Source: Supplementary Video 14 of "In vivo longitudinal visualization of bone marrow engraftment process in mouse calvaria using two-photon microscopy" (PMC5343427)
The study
The authors glue a small cover glass onto the exposed skull bone (calvaria) of living mice so that the same bone marrow cavities can be imaged repeatedly for weeks. Wild-type C57BL/6 recipients are lethally irradiated, then receive whole bone marrow cells from DsRed-expressing donor mice by intravenous injection.

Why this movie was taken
It belongs to a set of time-lapse recordings made on different days after transplantation to look at cell behaviour in the marrow; this one is from day 9. The mouse is anaesthetised. Single panel, single fixed depth, two-photon microscopy. Red: DsRed, transplanted donor cells. Green: FITC-dextran, injected intravenously before imaging to label the vasculature. Blue: second-harmonic signal from bone collagen. Recipient cells carry no label. 70 frames at 0.2 frames per second (5 s apart), about 350 s in total. Small field of view, about 258 µm across 512 pixels (about 0.5 µm per pixel); no scale bar or clock in the frames.

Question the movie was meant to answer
Over a few minutes on day 9 after transplantation, do cells in the marrow cavity move or change, and if so, which ones, where and how?

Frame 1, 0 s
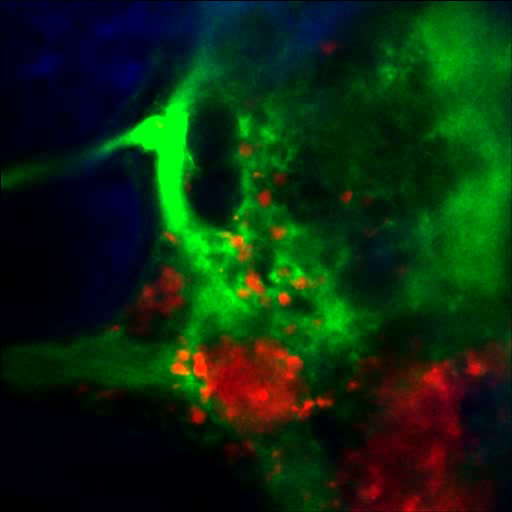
This is a marrow cavity in the skull of a living mouse, nine days after radiation destroyed its blood-forming cells and donor marrow was infused. Normally arterial blood passes into wide, thin-walled sinusoids; stem and progenitor cells divide in the surrounding stroma, and mature cells leave through the sinusoid walls. Transplanted cells use the same route in reverse, homing from the blood into the marrow before proliferating.

Engraftment is well under way but patchy. DsRed donor cells form a compact colony about 50 µm across and a larger mass nearby, too dense to resolve every cell, which suggests local proliferation, though one label cannot show whether each colony is clonal. Other donor cells, roughly 6–8 µm wide, sit singly or in small groups around the vascular bed. FITC-dextran fills a sharp-edged vessel about 14 µm wide beside the bone, then becomes diffuse and mottled beyond it, probably because irradiated sinusoids are dilated and leaky, although out-of-focus vessels could contribute. Collagen signal is faint in the adjoining bone. The dark oval beside the vessel excludes both labels and could be a fat cell or other unlabelled recipient tissue.

The recording asks which donor cells stay put and which migrate; a single frame cannot tell.

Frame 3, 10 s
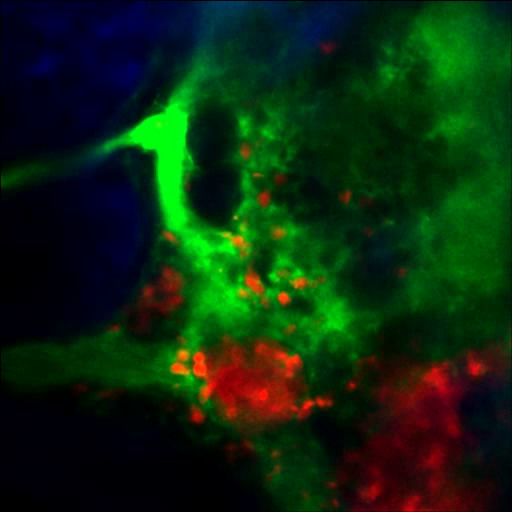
The donor cells hold their positions over these 10 s. The dense colonies, the scattered cells around the vessel and the isolated cells deeper in the marrow all keep their neighbours, with no displacement beyond small wobble. This does not yet mean they are anchored: leukocytes crawling through tissue typically cover several µm per minute, so even a motile cell would move only about 1 µm here. Cells carried by blood would appear and vanish between frames, and no DsRed cell clearly does so in the bright vessel.

At the colony edge nearest the vessel, one elongated DsRed profile has a shallow waist between two rounded lobes. The waist is equally marked at 0, 5 and 10 s, so these are probably two cells already touching; a division would need to show the waist deepening.

The FITC-dextran haze across the far marrow dims by about a fifth. A small focal shift could explain this, so it is not evidence of changing leakage or flow.

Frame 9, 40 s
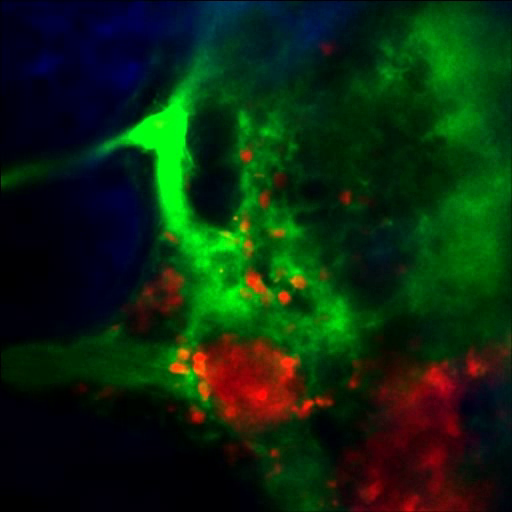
The donor cells at the lower edge of the dark oval, where the bright vessel opens into the leakier bed, are the first to rearrange. At 10 s, two touching DsRed profiles sat there. The one nearer the vessel fades over 30 s while a profile brightens about 8 µm away along the oval's rim, and the other stays nearly in place. A faint profile already occupied that destination at 10 s, so a second cell entering the plane, or one already stretched along the rim, is at least as likely as one cell covering the distance. A single donor cell farther along the rim rounds up and shifts about 2 µm, a pace compatible with crawling.

Blood flow is briefly disturbed. At 35 s only, dextran is missing from the neck where the thin side branch joins the bright vessel, with a trace of DsRed in the gap, and dextran also dims by 6–8% at the vessel's outlet and in the nearby bed. A cell passing through the neck probably interrupts plasma entering from the branch.

The larger colonies and most scattered cells keep their places, consistent with local retention, and the paired lobes at the colony edge have not drawn apart.

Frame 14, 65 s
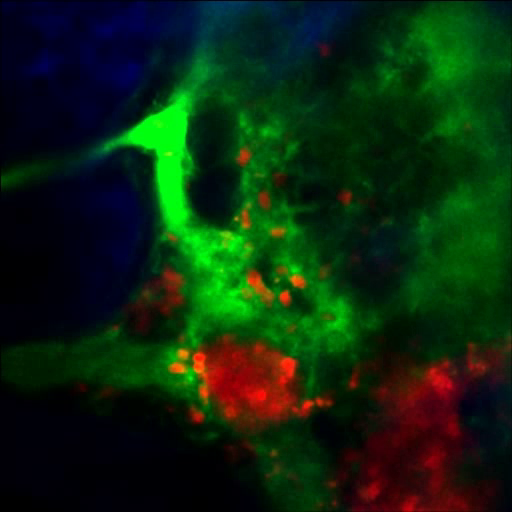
The donor cells around the vascular bed keep adjusting locally, while the colonies hold their places. On the dark oval's rim, one of the two DsRed profiles moves about 3 µm away from the vessel outlet and elongates, while its partner fades. That is roughly 8 µm/min, within the range of crawling leukocytes, so active migration is now a reasonable reading for this cell, though a focal shift could mimic part of it. The cell farther along the rim has stretched from round to oval with little net travel, as a cell probing its surroundings might.

A small, dim DsRed spot returns to the dextran-rich far marrow at 60–65 s, having been visible at 25–35 s and lost from 40 s. It reappears just as the surrounding dextran haze dims, so a stationary cell coming back into focus is likelier than an arrival. A thin streak crosses the bright vessel only at 65 s, possibly a donor cell in rapid transit. The dextran-poor patch below the outlet has largely filled in, so it was not a fixed structure held in focus.

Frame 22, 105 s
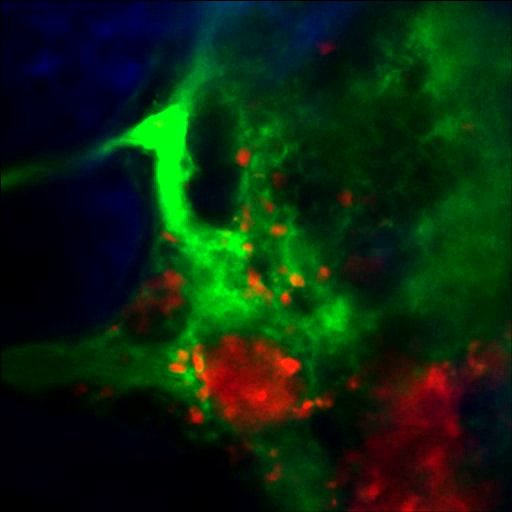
The donor cells are remodelling their shape more than travelling. Beside the dark oval, one DsRed cell narrows and slips about 4 µm deeper into the stroma over 40 s, roughly 6 µm/min, consistent with a leukocyte squeezing through a tight space. At the compact colony's far margin, a rounded cell becomes pointed outward from about 85 s and holds that shape, probably an amoeboid protrusion. The colony itself stays put.

The rim cell I read as migrating has gained no further ground; it dims and breaks into two parts, so sustained migration now looks less likely. The paired lobes at the colony edge merge back into one elongated profile, which argues against division.

Several faint cells brighten gradually, two of them in the vascular bed, while another fades and a dim DsRed patch emerges in the dark far marrow. Such mixed gains and losses could be cells moving vertically or slow focal drift. The faint streak in the bright vessel has gone, as expected of brief transit.

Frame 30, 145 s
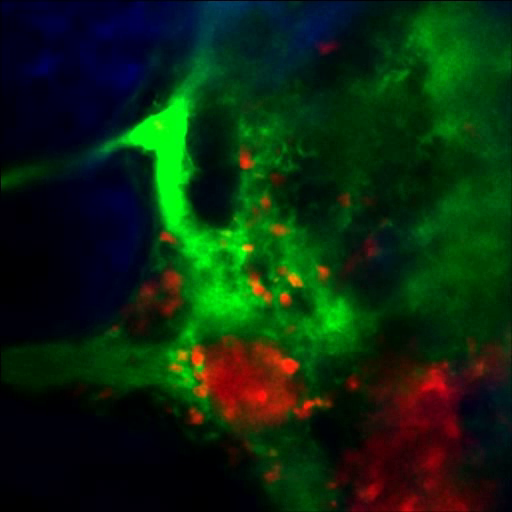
The donor cells at the edges of the vascular bed keep changing shape, while both large colonies stay put. The profile on the compact colony's vessel-facing edge narrows and breaks up around 120 s, then its upper part rounds into a bright cell by 140 s. Its earlier merging was therefore not lasting; overlapping cells shifting against each other fit better than division or one stable cell.

Beside the dark oval, a donor cell elongates with only about 2 µm of net travel, as an amoeboid cell might when probing. The fragmented cell on the oval's rim does more than fade: at 115 s a thin DsRed strand bridges it to a donor cell deeper in the stroma, the bridge breaks by 125 s, and the remaining strand swings away from the rim by 145 s. A cell thinning as it leaves the rim would look like this, but the pieces cannot be assigned to one cell.

In the far marrow, the dim DsRed patch tilts from 120 s and condenses into a brighter spot about 10 µm away with a faint trail. A migrating cell could do this, but so could another cell rising into focus. In the small colony beside the vessel outlet, individual rounded cells become distinguishable without dispersing.

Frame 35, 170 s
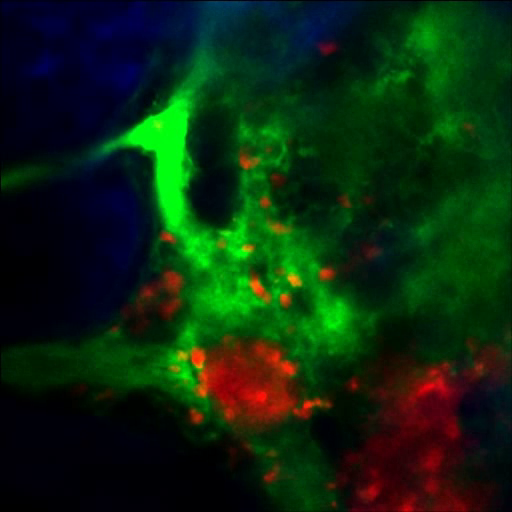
Donor cells around the vascular bed keep extending and reshaping without dispersing, as expected of leukocytes probing their surroundings. The cell beside the dark oval is the clearest case: from about 155–160 s it broadens and sends a lobe roughly 5 µm away from the oval, while its body stays put. That looks like an amoeboid protrusion, though a neighbour coming into focus could contribute. Another cell, at the bed's far edge, rounds out and shifts about 2 µm outward, roughly 5 µm/min, a plausible crawling speed.

The pointed cell on the compact colony's far margin dims and flattens along the rim from about 160 s. Its protrusion was therefore temporary, or the cell has partly left the plane; it has not departed outward.

In the far marrow, the condensed DsRed spot dims and its trail fades with little further travel, weakening the migration reading. A faint cell brightens below the oval, possibly the lost rim cell returning to focus, but its identity is uncertain. Both large colonies remain in place.

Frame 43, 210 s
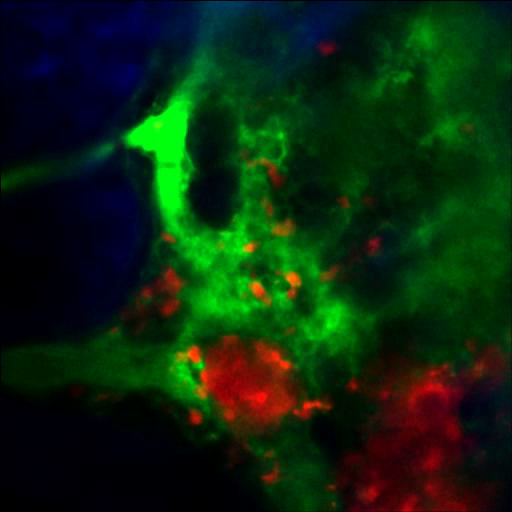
The donor cell beside the dark oval begins to relocate, while both large colonies stay put. Its body empties from about 180 s as a narrow curved strand fills ahead of it and reaches a dimmer resident neighbour by 205–210 s, about 15 µm away. DsRed lost at the starting place is matched by gain along the strand and at its far end, while the resident neighbour was steady before contact. One cell pouring itself forward, as amoeboid leukocytes do, explains this better than two overlapping cells or a focal shift.

In the bed, one cell slips about 4–5 µm around a dextran-poor patch and touches its neighbour by about 205–210 s. The cell at the bed's far edge dims and stretches without leaving. On the compact colony's vessel-facing edge, a round cell narrows and dextran fills the gap beside it.

The side branch becomes blocked. From 175 s dextran is missing at its neck, with weak DsRed in the gap, and the gap creeps about 5 µm toward the bright vessel. Dextran drops at once by about 11% at the vessel's outlet and 5% in the bed, so the branch probably feeds both, and a lodged donor cell is probably obstructing it. Dark bars crossing the vessel at 210 s may be an unlabelled blood cell in transit.

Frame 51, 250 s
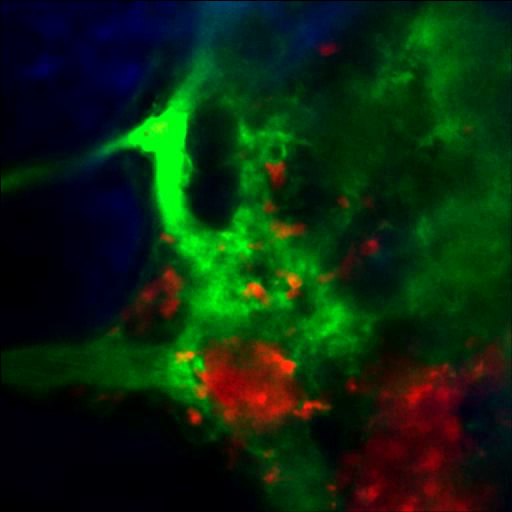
The donor cell that left the oval's edge completes a genuine short migration. Its rear leaves the strand and, by 230–250 s, nearly all its DsRed lies about 15 µm from where it began, against a dimmer resident cell; together they look like one wedge. Averaged from about 160 s the cell makes roughly 10 µm/min, well below the 30 µm/min neutrophils can reach (PMC10309577), though DsRed does not identify the lineage. Just below it, another cell pushes out a pointed lobe about 5–6 µm long from 225 s while its body stays put, probably a protrusion.

The obstruction in the side branch clears. The DsRed spot in the neck brightens and advances about 6 µm toward the bright vessel by 245 s. At 250 s the neck is open, a small dark notch lies just inside the vessel, and dextran recovers by about 10% at the outlet and in the bed. A donor cell probably squeezed through and was released into the larger vessel. The dark marks seen in that vessel at 210–225 s shift up and down its length without steady advance, so several unlabelled cells passing are as likely as one slow cell.

The rounded cell on the compact colony's vessel-facing edge fades, as does one below the oval, probably leaving the plane. Both large colonies stay put.

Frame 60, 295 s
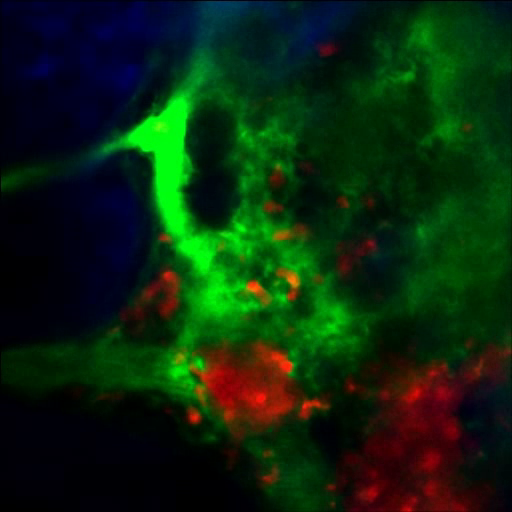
The donor cells in the leaky vascular bed stretch and press together. Beside the dextran-poor patch, DsRed forms a crescent roughly 13–15 µm long by 295 s. It is not one lengthening cell: its lower arm slid in and touched the bright middle cell earlier, the two were already an arc at 250 s, and now a dimmer cell at the upper end brightens beside them. Neighbours packing around an unlabelled cell or sinusoid wall fit best. The nearest companion also draws out to about 10 µm, trailing a dimmer tail away from a bright, nearly stationary front.

The cell that migrated from the oval dims from about 265 s. As it does, a faint DsRed lobe emerges from its outer edge, separates by 280 s and lies about 9 µm farther on by 295 s, roughly 17 µm/min. This may be the same cell moving on at another depth, or a second cell that was behind it. Farther below, a DsRed rod continuous at 260–270 s separates into two profiles by 280–295 s, more like overlapping cells parting than division.

In the far marrow, the old trail condenses as its brighter spot dims, so two cells are now likelier than one migrating. Both large colonies remain in place.

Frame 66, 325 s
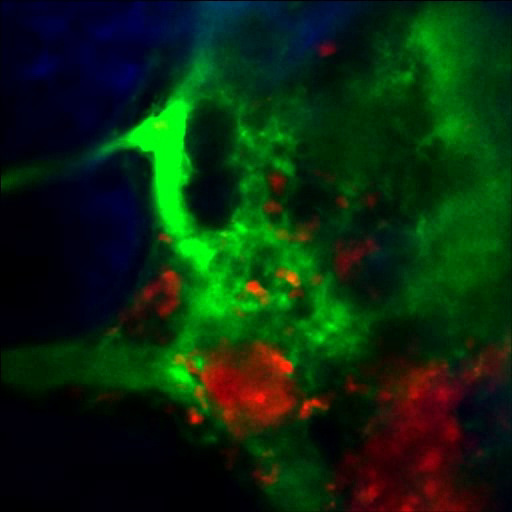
The crescent of donor cells beside the dextran-poor patch comes apart without any cell travelling far. Its bright middle cell stays while the lower arm dims to a remnant by 325 s, as expected of separate touching cells losing contact or one leaving the plane. Its companion's tail shortens while its front stays put. Near the oval, the pointed tip left by the migrated cell fades by about 310 s, leaving the resident cell alone and rounded; this is a neighbour unmasked more than one cell retracting.

Between the oval and the far marrow, the faint DsRed cell keeps moving outward. It advances about 4 µm by 310 s, then by 320–325 s thins into a streak whose tip reaches about 7 µm farther. That pace is brisk but possible for an amoeboid cell; vertical movement or a second cell may contribute to the streak.

In the far marrow, the small DsRed spot persists to 320 s and is almost lost at 325 s, as the surrounding dextran pattern also changes. A focal shift is therefore likelier than departure. Both large colonies remain in place.

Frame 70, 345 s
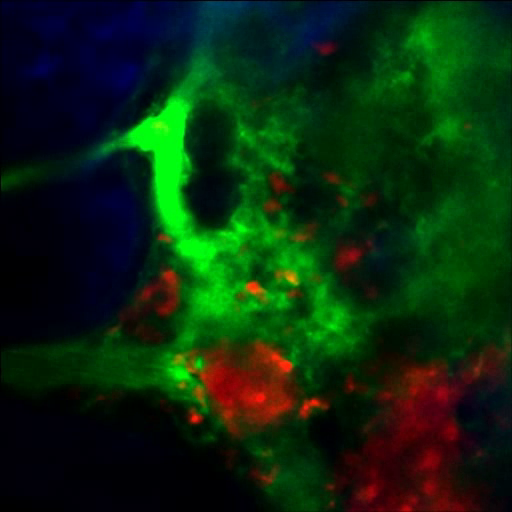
The resident donor cell near the dark oval starts probing while the colonies stay put. It had rounded up, and by 340–345 s it extends a blunt point about 5 µm away from the oval. The faint streak farther out fills into a short, distinct cell by 340–345 s, with its body about 10 µm beyond where it sat at 310 s. A rear catching up with a leading protrusion explains this well. Followed from its first appearance at 265 s, this profile has gone about 23 µm, near 17 µm/min. The loose DsRed patch nearest the far marrow condenses into one bright body from about 330 s, by cell contraction or by a cell moving vertically.

A compact DsRed cell occupies the thin side branch beside the junction only at 335 s. Dextran at the vessel's outlet falls by about 13% in that frame and recovers by 340 s, when a dark notch lies just inside the larger vessel. A donor cell travelling from branch to vessel probably blocked the inflow for a moment. Engraftment and circulation therefore appear to coexist.

The tiny far-marrow DsRed spot is visible again at 345 s, supporting a focal explanation for its loss. Over the recording, most retained cells change shape locally, but at least one clearly migrates, and no division is evident.

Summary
Bone marrow makes blood cells in stroma threaded by sinusoids, which let cells pass between tissue and blood. Nine days after irradiation, DsRed donor cells have refilled this cavity unevenly: compact colonies, probably built by local proliferation, coexist with scattered cells in a dextran-permeated bed that is probably leaky sinusoids. Both large colonies keep their positions from 0 to 345 s, which shows short-term retention.

Scattered cells remodel within tens of seconds, and at least one relocates. Beside the oval, a donor cell extends a lobe at 155–160 s, stretches into a curved strand by 195–210 s and gathers about 15 µm away by 240 s, against a dimmer resident cell. In the bed, a cell slides 4–5 µm to touch its neighbour by about 210 s; with a third cell they form a crescent at 295 s that comes apart by 325 s. In the blood, a donor cell probably lodges in the neck of the side branch from 175 to 245 s and then passes on. No division is demonstrable.

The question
The movie answers yes for a minority of cells. The clearest migration is the cell leaving the oval's edge (160–240 s): its DsRed total stays nearly constant while the signal shifts along a continuous path, at roughly 10 µm/min. From 265 s a faint profile emerges from the same place and travels about 23 µm outward by 345 s, near 17 µm/min; it may be the same cell at another depth or a second one. Both rates are within the range of fast leukocytes (neutrophils reach 30 µm/min, PMC10309577).

Most other scattered cells extend, bend and retract nearly in place. The cell at the bed's far edge is not a migrant: it dims where it sits while a separate patch deeper in the marrow brightens. The large colonies do not relocate (0, 65, 170, 250 and 345 s), although cells at their edges reshape or fade. Fixed depth and a shared label leave lineage, vertical movement and some identities unresolved. Unlabelled recipient cells cannot be followed reliably.

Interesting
1. Dextran vanishes from the side-branch neck at 35 s, 175–245 s and 335 s. DsRed lies in the gap each time (faint at 35 s), and dextran at the vessel outlet and in the nearby bed falls by 5–13% in the same frames. Single donor cells may transiently block a branch that feeds this bed. Confidence is moderate, because flow itself was not measured. Line scans of blood velocity would test it. A separate DsRed spot stays fixed in the wide junction, about 20 µm from the neck; it could be an arrested cell or bleed-through from saturated dextran.

2. Dextran outlines a rounded dark space roughly 8–10 µm wide beside the oval, clearest at 225–255 s and lost by 345 s. The migrating donor cell curves along its edge. It may be an unlabelled recipient cell or a capillary loop. Confidence is low to moderate. A recipient-cell reporter, endothelial labelling and z-stacks would distinguish these.

3. The small colony near the vessel outlet goes from a clumped patch at 0 s to a hooked rim around a darker core at 345 s, while the large colonies keep their outlines. Its cells may be rearranging around a stromal cell or vessel. Confidence is low, since focal drift could expose another layer. Repeated z-stacks with multicolour donor cells and stromal labelling would test this.

